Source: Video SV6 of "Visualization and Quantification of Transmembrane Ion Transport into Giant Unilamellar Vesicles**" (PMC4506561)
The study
The authors test a synthetic anion carrier, bis(thioureido)decalin 1, in synthetic cell-sized vesicles (no living cells) of POPC and cholesterol (7:3), grown on a hydrogel designed to yield diameters of 10-40 µm. Vesicles are filled with NaNO3, sucrose and the dye lucigenin; outside are NaNO3 and glucose.

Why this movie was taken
It belongs to repeat experiments in which a lissamine rhodamine B-labelled lipid (0.1 mol %) was added so that membranes could be seen together with the contents. Green is presumably lucigenin in the interior (488 nm excitation), whose emission is quenched by chloride; red is presumably rhodamine in the membranes (532 nm), brighter where more bilayers are stacked. The carrier is probably at 0.04 mol % (the paired video being 0.01 %), inferred from file order. Single-view confocal time lapse; in these experiments NaCl was added outside after about 30-60 s, to about 50 mM chloride. Frame interval and scale are not given.

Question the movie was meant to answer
How does the lucigenin signal of individual vesicles behave over time, and does it relate to their membrane rhodamine signal?

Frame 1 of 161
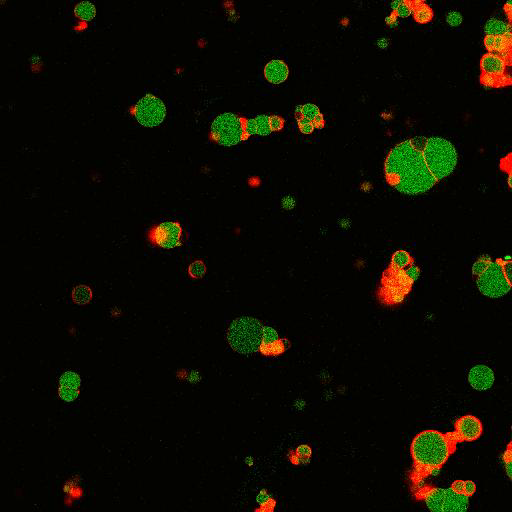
These synthetic vesicles are cell-sized sacs of POPC and cholesterol that hold lucigenin and nitrate, with no proteins or metabolism. A lipid bilayer on its own is almost impermeable to chloride. The decalin carrier, dissolved in the membrane, should bind an anion through its thiourea NH groups, shield its charge and diffuse across. Once chloride is added outside, it should enter while nitrate leaves, keeping charge balanced, and chloride colliding with excited lucigenin will quench its emission. Lumen dimming therefore reports transport, and the rhodamine lipid shows how much membrane surrounds each lumen.

At this moment the vesicles appear to be loaded and largely unquenched: lucigenin fills most lumens evenly and the surrounding solution is dark, so the membranes are holding their dye. This fits the period before chloride has acted, though one frame cannot prove it. The population is mixed. Some isolated vesicles have barely detectable rhodamine rims, probably one or few bilayers, while others have thick rims or sit in dense lipid aggregates, probably stacked membranes. Adhering vesicles share flattened septa, which reduces the surface facing the outside solution. A few lumens, including the small compartment wedged between the two largest vesicles, are already dim, perhaps from poorer dye loading, so each vesicle must be compared with its own start.

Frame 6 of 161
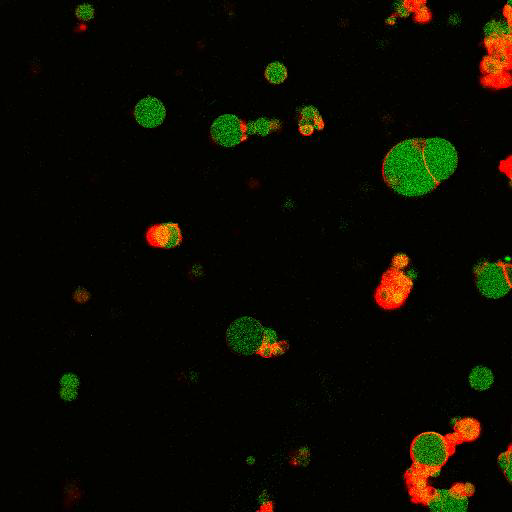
The vesicles have held their contents: the large lumens that remain well sectioned keep nearly the same lucigenin brightness, so there is no clear sign yet of chloride entry. The one abrupt change, just before this frame, is in which part of each vesicle is sampled. The focal plane has probably moved upward, perhaps because the chamber was disturbed by the NaCl addition, though that cannot be seen.

Sucrose-filled vesicles are denser than the glucose outside and should settle, leaving small ones with lower equators. That fits what happens: small vesicles shrink or fade, while the largest pair widens slightly. Rhodamine fades along with lucigenin in many small vesicles, which chloride quenching would not explain.

One thick-rimmed vesicle, joined to a larger one, now shows rhodamine across its whole face, as expected when its upper cap is cut tangentially. Some lipid I called dense aggregate may likewise be vesicle caps, so rhodamine brightness alone does not count bilayers.

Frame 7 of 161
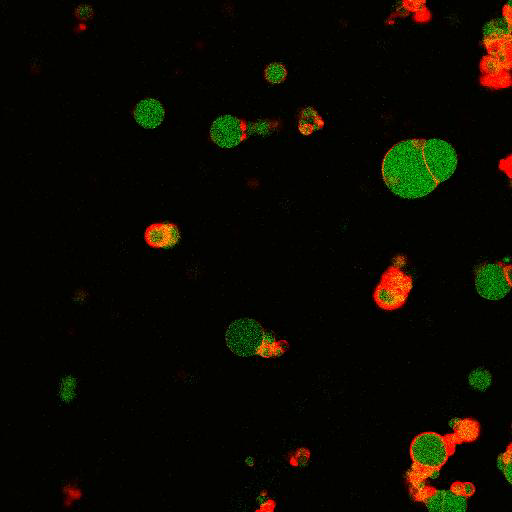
Sampling height still dominates: the section has probably moved farther up relative to the vesicles, and whole-population chloride quenching is not evident. The largest joined pair keeps nearly all its lucigenin brightness and its section widens further, to about 18% more area than at the start, while several small, faint-rimmed vesicles shrink, blur and dim, as expected when the section moves away from their equators.

Taller, membrane-rich assemblies change the opposite way. In the vesicle left of centre, the rhodamine-covered side lobe opens a lucigenin-filled lumen inside a ring, while membrane now covers more of its partner. A lumen also opens in the large lipid cluster, so stacked membranes can hide dye-filled compartments. The small thick-rimmed vesicle at lower right, joined to a larger one, stays covered by rhodamine, so it is still cut near its cap. A single shift in height can do all this, because each vesicle is cut according to how tall it is.

A few small clustered compartments lose lucigenin while their rhodamine stays strong. Small vesicles have more membrane per volume, so transport could quench them first, but a section cutting more membrane and less lumen would look the same.

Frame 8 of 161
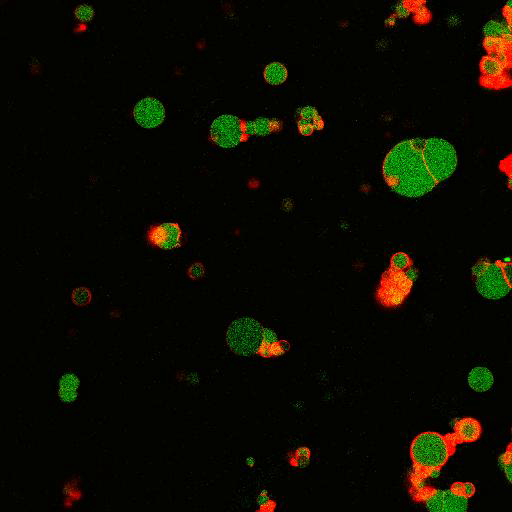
The vesicles still hold their lucigenin, and the small ones that had faded recover it within one frame. The free vesicle below the right-edge pair brightens and regains a sharp outline, and the small cluster near the top centre shows filled lumens again. Chloride quenching would not be expected to reverse so quickly while chloride stayed outside, so the losses in clustered compartments at frame 7 were probably sectioning, not early transport.

Settling is also one-way, so a focal plane dropping back toward the chamber floor explains this better. It can account for the opposite changes too: compartments at different heights enter and leave the section together. In the large lipid cluster, one lumen disappears beneath membrane while another opens at its upper end.

Two small isolated vesicles left of centre, almost lost at frame 7, return as rhodamine rings around dim lumens. Their lumens were already dim at frame 1 and come back only slightly below that level, so poor dye loading or off-equator sectioning explains them better than early chloride entry. The largest pair remains essentially unquenched.

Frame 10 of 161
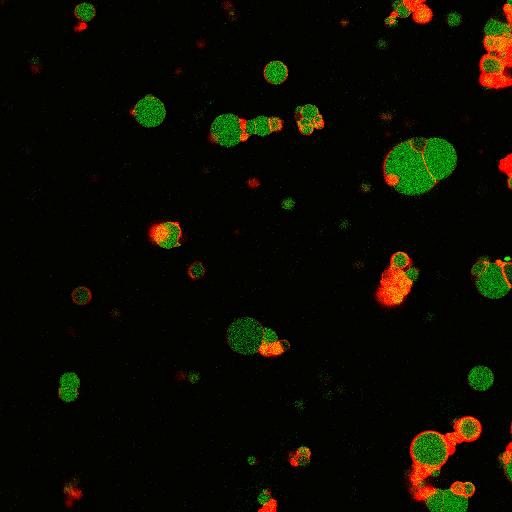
The vesicles still hold their lucigenin, with no lasting sign that chloride has entered: the small lumens dip once more at frame 9 and refill by frame 10, while the largest joined pair stays nearly constant. The small vesicle capping the central lipid cluster is telling, because it keeps a sharp rhodamine ring as its lumen darkens and then recovers. A retained rim therefore does not prove quenching. The lucigenin and rhodamine channels may sample slightly different heights, which would hit small lumens hardest.

Faint lucigenin-filled vesicles now appear in several places, and the end compartment of the chain near the top opens into a rimmed lumen. Probably the section has dropped again toward small, settled vesicles. The two thin-rimmed, dim vesicles also dip and recover, ending no dimmer than at frame 8, so progressive chloride entry gains no support there. Carrier-driven quenching should instead appear as a sustained loss.

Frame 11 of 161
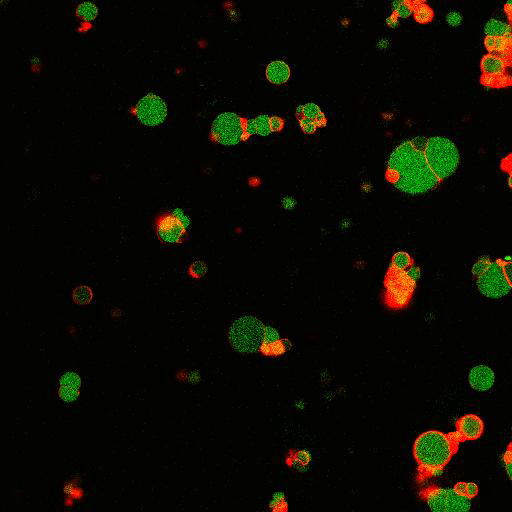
The vesicles still hold their lucigenin, and what changes is how some assemblies are oriented, with no sign of chloride entry. The thick-rimmed vesicle left of centre moves farther than the small drift shared by its neighbours, and two dye-filled compartments appear at its upper edge. They probably rolled or tilted into the section along with the assembly. Budding is unlikely, because they appear fully filled within one frame while the parent lumen does not obviously shrink.

The two compartments are about as bright as the parent lumen, so they are loaded and not obviously quenched, and their faint rims suggest fewer bilayers than the stacked lipid beside them. The small vesicle below now carries a rhodamine crescent on one side, and a cluster at the bottom edge also shifts more than the rest. Residual flow could be turning loosely held assemblies, so focal drift alone no longer explains every change. The largest pair stays nearly constant.

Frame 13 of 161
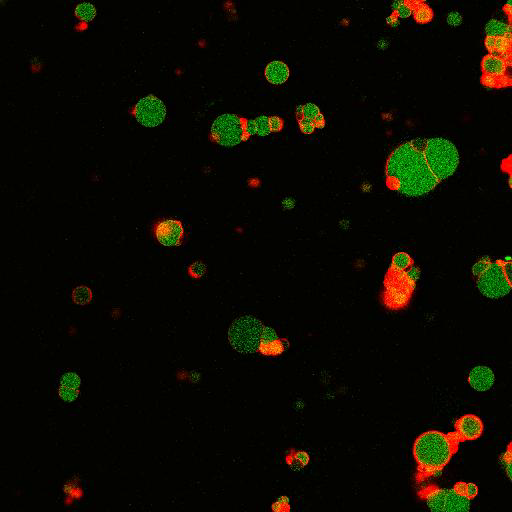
The first sustained loss of lucigenin signal begins here, probably as chloride starts to enter. At frame 11 nearly every large lumen still matched its starting level; by frame 13 several have slipped by about a tenth: the larger lumen below the centre, the isolated vesicle left of the chain, the chain's largest vesicle and the right-edge vesicle. The joined pair at lower left and the smaller lumen below the centre lose somewhat more, as their larger membrane-to-volume ratios would predict. Outlines hardly change, and the largest pair and the thick-rimmed vesicle at lower right stay within a few percent of their start, so general bleaching fits poorly. Sampling height could still mimic so small a loss.

The assembly left of centre shows how readily vesicles enter and leave the section. Its two dye-filled upper compartments vanish by frame 12 and stay absent, while the parent lumen remains similar in size. They probably rolled out of the plane; fusion should have enlarged the parent, and complete quenching within one frame beside a bright lumen is unlikely.

The rhodamine edge on one side of the largest vesicle, visible in earlier frames and obscured at frames 11-12, is back, so it is probably real membrane seen at the right tilt, not newly added bilayers.

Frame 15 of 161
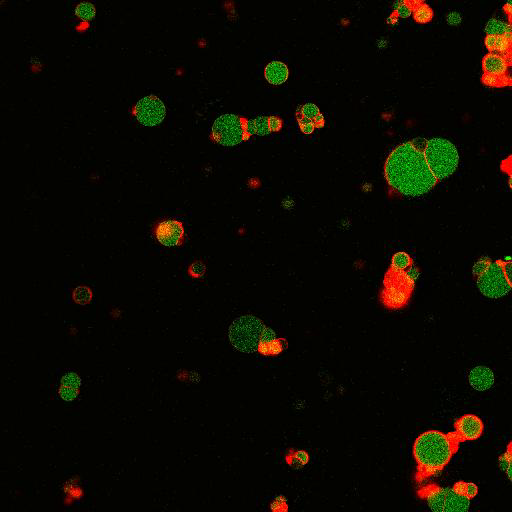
Most vesicles are now losing lucigenin signal step by step, so chloride is probably entering much of the population. The larger lumen below the centre, the chain's largest vesicle and the joined pair at lower left are down by about a quarter, the isolated vesicle left of the chain by a fifth, and the free vesicle below the right-edge pair by about an eighth, with outlines nearly unchanged. The smaller lumen below the centre, which has more membrane per volume, has faded further than its partner.

Even the largest pair has slipped, by about 7% in the larger lumen and 13% in the smaller. The thick-rimmed vesicle at lower right keeps its full signal and the round top-centre vesicle nearly so, which argues against a general loss of excitation. Losses that accumulate over three frames without rebound also fit sampling height poorly.

The small rhodamine-rich vesicle that has sat against the largest pair since the start slides along its edge: a cap at frame 13, a ring around a dark lumen at frame 14, then a faint blur. It probably rolled through the section. Its lumen is dark despite the thick rim, perhaps because little dye was loaded.

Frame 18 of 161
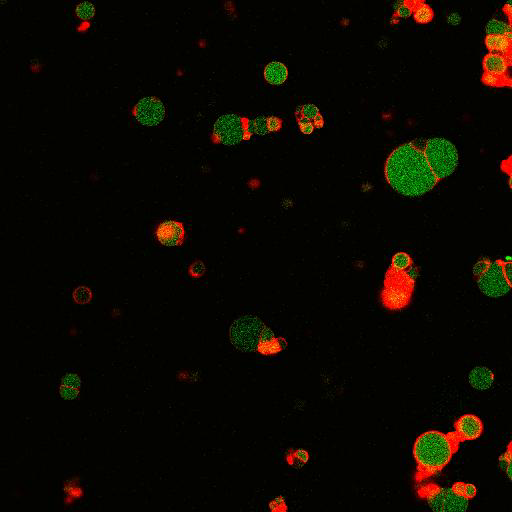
The vesicle population is taking up chloride, unevenly. The losses deepen in small steps without the quick rebounds of frames 8-10. The larger lumen below the centre, the joined pair at lower left, the free vesicle below the right-edge pair, the isolated vesicle left of the chain and the chain's largest vesicle each keep only about 55-65% of their starting lucigenin signal, with outlines intact. Focal drift explains this less well than progressive quenching by chloride exchanged for nitrate through the carrier. Dye leakage is not strictly excluded.

The largest pair is clearly included but slower, down by about a sixth in the larger lumen and a quarter in the smaller, perhaps because these vesicles have little membrane per volume. The round top-centre vesicle has lost about a tenth, and the thick-rimmed vesicle at lower right essentially nothing, which argues against uniform bleaching. Both of these have stronger rhodamine rims than the fast vesicles, the top-centre one moderately and the lower-right one greatly, so extra bilayers could be slowing entry. Size alone fails: the lumen below the centre is larger than the top-centre vesicle yet much faster. Differences in carrier content may contribute.

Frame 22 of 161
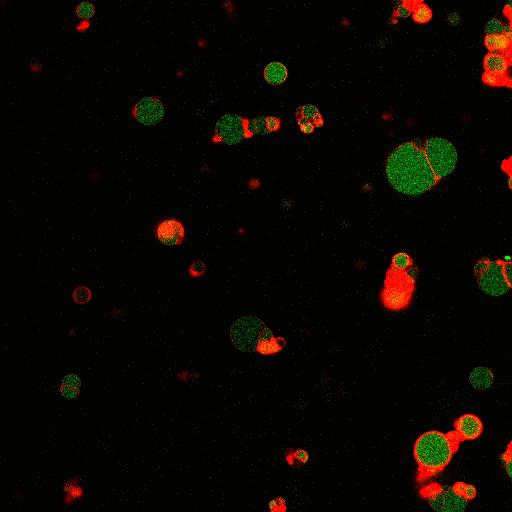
The vesicles continue to take up chloride at unequal rates, so the split in the population is now clearer. The larger lumen below the centre, the isolated vesicle left of the chain, the chain's largest vesicle and the free vesicle at lower right have each lost about half their lucigenin signal, and the right-edge vesicle nearly as much. The largest pair has also dimmed plainly, by nearly 30% in the larger lumen and a third in the smaller.

Each large lumen dims evenly; in the largest one the centre and the outer part keep the same fraction of their signal. Ions cross a lumen this size by diffusion in well under a second, so the carrier's passage through the bilayer probably sets the pace. Several vesicles look several percent narrower than at the start. A one-for-one exchange should not move much water, so this is either a shifted section or water drawn out by the added salt.

The round top-centre vesicle has lost only about a fifth and the thick-rimmed vesicle at lower right almost nothing. Both have brighter rhodamine rims than the fast vesicles, as expected if extra bilayers slow entry, although some small compartments with strong rhodamine, such as the end of the chain, also dim quickly.

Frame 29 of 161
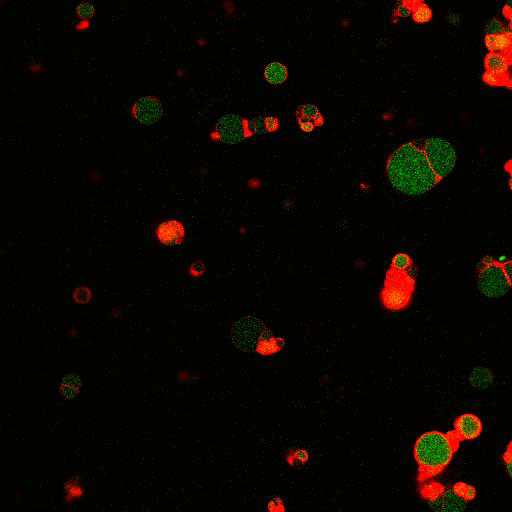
The vesicles keep exchanging nitrate for chloride, and the two lumens of the largest pair have drawn apart. They began equally bright; the larger now keeps nearly 60% of its lucigenin signal and the smaller just under half, a difference of about a fifth across their shared septum. They lie side by side under the same illumination, so bleaching or focal drift explains this poorly. The smaller partner's greater membrane-to-volume ratio probably lets it fill faster.

The fast vesicles, namely the larger lumen below the centre, the isolated vesicle left of the chain, the chain's largest vesicle, the lower-left pair and the free vesicle at lower right, are down to roughly a third or less of their start. The lumen below the centre looks faintest mainly because it began at about half the signal of the others; by fraction lost it is one of this group. Rhodamine rims and septa persist, so the membranes remain intact as the contents are quenched.

The thick-rimmed vesicle at lower right now shows its first small loss, about 6%, long after the others began. Such a delay is expected if chloride must cross several bilayers in turn. The top-centre vesicle, with a rim of intermediate rhodamine, keeps two thirds.

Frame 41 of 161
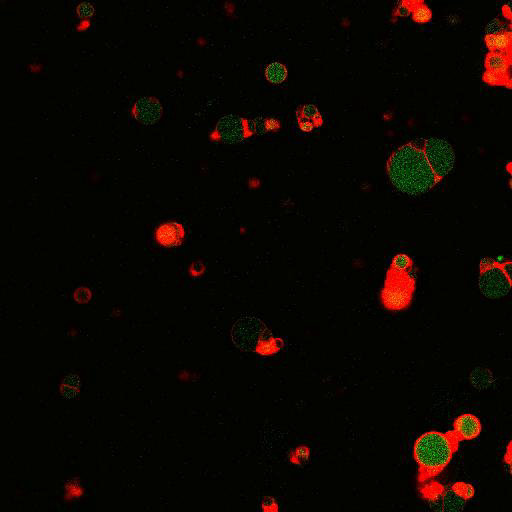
The vesicles go on exchanging nitrate for chloride, and the largest pair is well quenched: the larger lumen keeps about 41% of its starting lucigenin signal and the smaller about a third, with their septum intact. The free vesicle at lower right also dims, leaving its rhodamine rim easier to see around a fading lumen.

The larger lumen below the centre appears to lose little, but the sensor misleads here. In collisional quenching the chloride level follows the inverse of the emission, which is why transport rates are fitted to inverted lucigenin traces in related vesicle work (PMC5947650). Its fall from about 30% to 20% of start since frame 29 therefore means chloride is probably still entering at close to its earlier rate. Small changes in a dim lumen do not show equilibrium.

The thick-rimmed vesicle at lower right changes least, down about 15% overall, consistent with stacked bilayers slowing entry. The top-centre vesicle, with its intermediate rim, is at about half. The rhodamine edge on the largest vesicle has been seen repeatedly since the first frame, so local extra membrane is more likely than brief motion between channels.

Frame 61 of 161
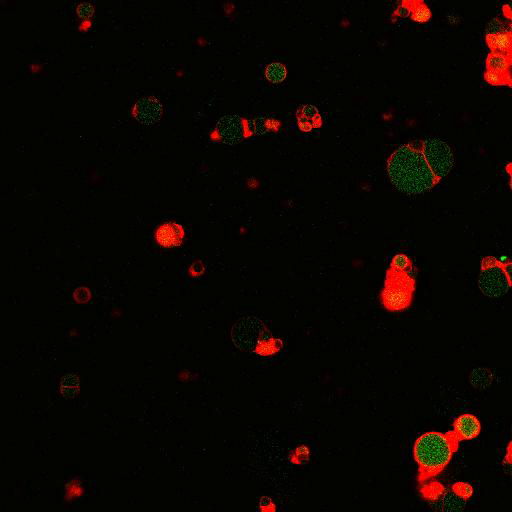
The vesicles continue exchanging nitrate for chloride, and the largest visible changes are now in those that had stayed bright. The larger lumen of the biggest pair falls to about 28% of its starting lucigenin signal and its partner to about 22%. The smaller remains ahead, so any anion exchange across their shared septum, probably two apposed bilayers, is too slow to erase the difference. The round top-centre vesicle falls to just over a third, so its membrane is slow but far from impermeable.

The thick-rimmed vesicle at lower right now loses as much signal as the largest pair over the same interval, from about 85% to 73% of its start, and the lumen joined to it falls in step. Their delayed, steady decline fits slow chloride entry through stacked bilayers, though some bleaching could be included.

The faint lumen below the centre drops from about 20% to 13% of its start. That looks slight, but on an inverse scale it is still a substantial chloride gain, so this vesicle is not yet at rest. Rims and septa persist around the dimmed lumens, so quenching proceeds without visible membrane rupture.

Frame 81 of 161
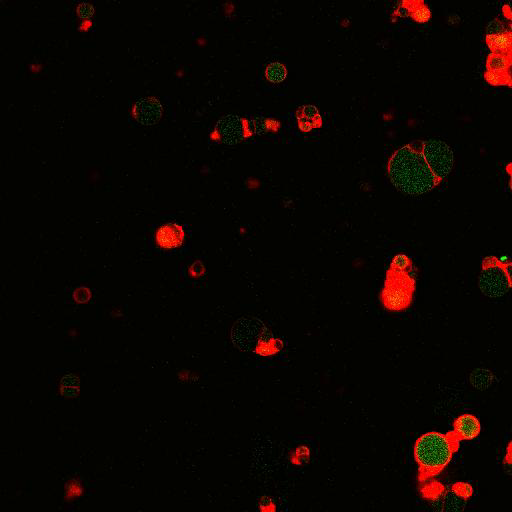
The fast vesicles have entered a slow late phase, while the slow ones keep gaining chloride. The larger lumen below the centre, the isolated vesicle left of the chain, the chain's largest vesicle and the free vesicle at lower right lie at about 11-14% of their starting lucigenin signal and change little. Although they began at different brightness, they are converging on a similar fraction, as expected for vesicles with the same filling in one bath.

One-for-one exchange should stop once the chloride-to-nitrate ratio inside matches that outside. Nitrate remains on both sides, so some lucigenin should stay unquenched, and a dim but visible lumen need not mean incomplete transport.

Both lumens of the largest pair lose a little more, to about 23% and 17%. The thick-rimmed vesicle at lower right falls to about 65% of its start, now a larger loss than in any fast vesicle, so it is far from that ratio and still exchanging, perhaps because chloride must cross several bilayers in series. The top-centre vesicle, with an intermediate rhodamine rim, is at about 30%. Rims and septa persist, giving no sign of rupture.

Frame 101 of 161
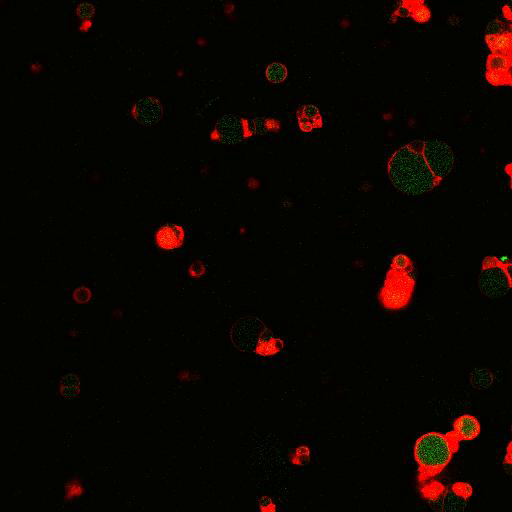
The fast vesicles stay in their slow late phase, with little further quenching: the faint lumen below the centre and the isolated vesicle left of the chain hold at about a tenth of their starting lucigenin signal. They are probably near their final chloride-to-nitrate ratio, although weak sensor response and noise in such dim lumens could hide slow exchange. The larger lumen of the biggest pair loses a little more and its partner stays dimmer.

Membrane-rich assemblies are still exchanging. In the central lipid cluster, the capping vesicle and the compartment at the lower end have lost about a fifth and a third of the lucigenin signal they had at frame 81, whereas the middle of the cluster was quenched long before and is steady. Compartments enclosed by stacked bilayers should fill late, because chloride must cross each bilayer in turn, but a slight tilt or bleaching could contribute.

The thick-rimmed vesicle at lower right is still the brightest large lumen, at about 60% of its start, and it too keeps falling slowly, as does the top-centre vesicle. Rims are intact, so slow exchange continues without visible rupture.

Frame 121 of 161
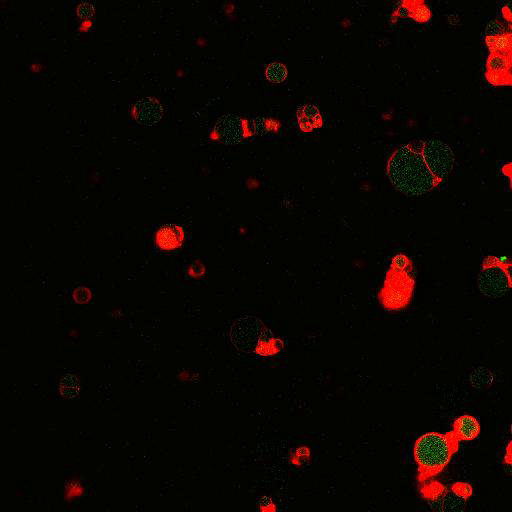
The population is now split between vesicles at rest and vesicles still taking up chloride. The faint lumen below the centre, the isolated vesicle left of the chain and the free vesicle at lower right hold steady at about 9-11% of their starting lucigenin signal, which supports a plateau at a common chloride-to-nitrate ratio.

In the biggest pair the larger lumen still loses a little while the smaller hardly changes, so the difference across the septum is beginning to narrow. Such convergence is expected if both approach the same ratio and the smaller simply got there sooner, though slow bleaching could contribute to so small a loss.

The thick-rimmed vesicle at lower right still stands out as the brightest large lumen, but it is not at rest: it has fallen from about 60% to 55% of its start since frame 101, and the lumen joined to it falls similarly. Stacked bilayers probably keep their exchange slow without stopping it. The top-centre vesicle also edges down. Rims and septa persist, so the membranes remain intact without visible swelling beyond small shifts in section.

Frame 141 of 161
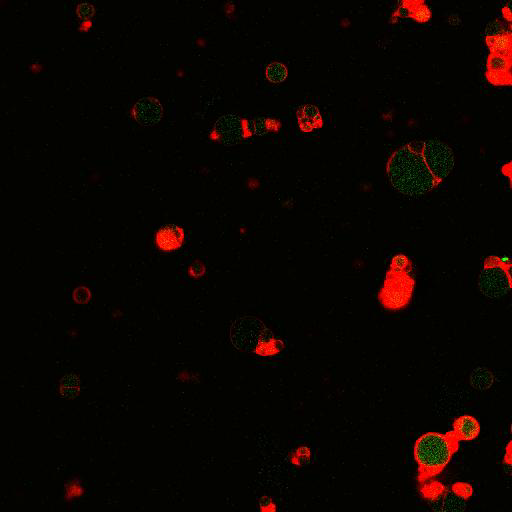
The fast vesicles are at rest, while the slow ones still lose lucigenin signal by amounts too small to notice from one frame to the next but clear when frames are averaged. The thick-rimmed vesicle at lower right slips to about half its starting signal, the top-centre vesicle to about a fifth, and the capping vesicle of the central cluster to about a quarter. Dye is still retained and septa hold, so the membranes have not visibly ruptured.

The final brightness of the lumens differs, but much of that comes from unequal starting signal. The lumen below the centre looks faintest because it began at about half the signal of its neighbours; relative to its own start it sits at about 9%, close to the isolated vesicle, the chain's largest vesicle and the free vesicle at lower right, at 10-11%. Vesicles with the same filling and fully exchanged anions should end with similar quenching, so this agreement supports a shared end point for the fast group.

The largest pair, at about 14-16%, is close behind. The thick-rimmed vesicle is far from that level and still drifting toward it, as expected if several bilayers slow its exchange.

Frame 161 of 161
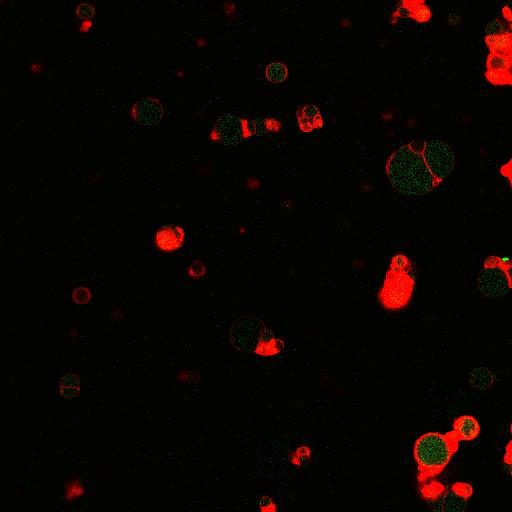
The fast vesicles remain at rest and the slow ones are still edging toward them as the movie ends. The thick-rimmed vesicle at lower right finishes at about 48% of its starting lucigenin signal, so it has lost half, and the lumen joined to it is similar. Rims and septa hold, with dye still inside.

The final levels are best judged against each vesicle's own start, because collisional quenching removes the same fraction of emission at a given chloride level whatever the dye loading. The lumen below the centre, the isolated vesicle, the chain's largest vesicle and the free vesicle at lower right end at about 9-12%, the largest pair at about 14-15% with its two lumens nearly matched again, and the top-centre vesicle at 18-19%. That clustering fits one shared chloride-to-nitrate ratio, approached at different speeds. On an inverse-emission scale the thick-rimmed vesicle has gained only about a tenth as much chloride as the fast group.

Heavy rhodamine fits slow transport, and the top-centre vesicle, with its intermediate rim, was intermediate in speed. Several small compartments with strong rhodamine were fast, however, so a bright rim does not guarantee slowness; vesicle size, carrier content or neighbouring membranes that add rhodamine probably contribute.

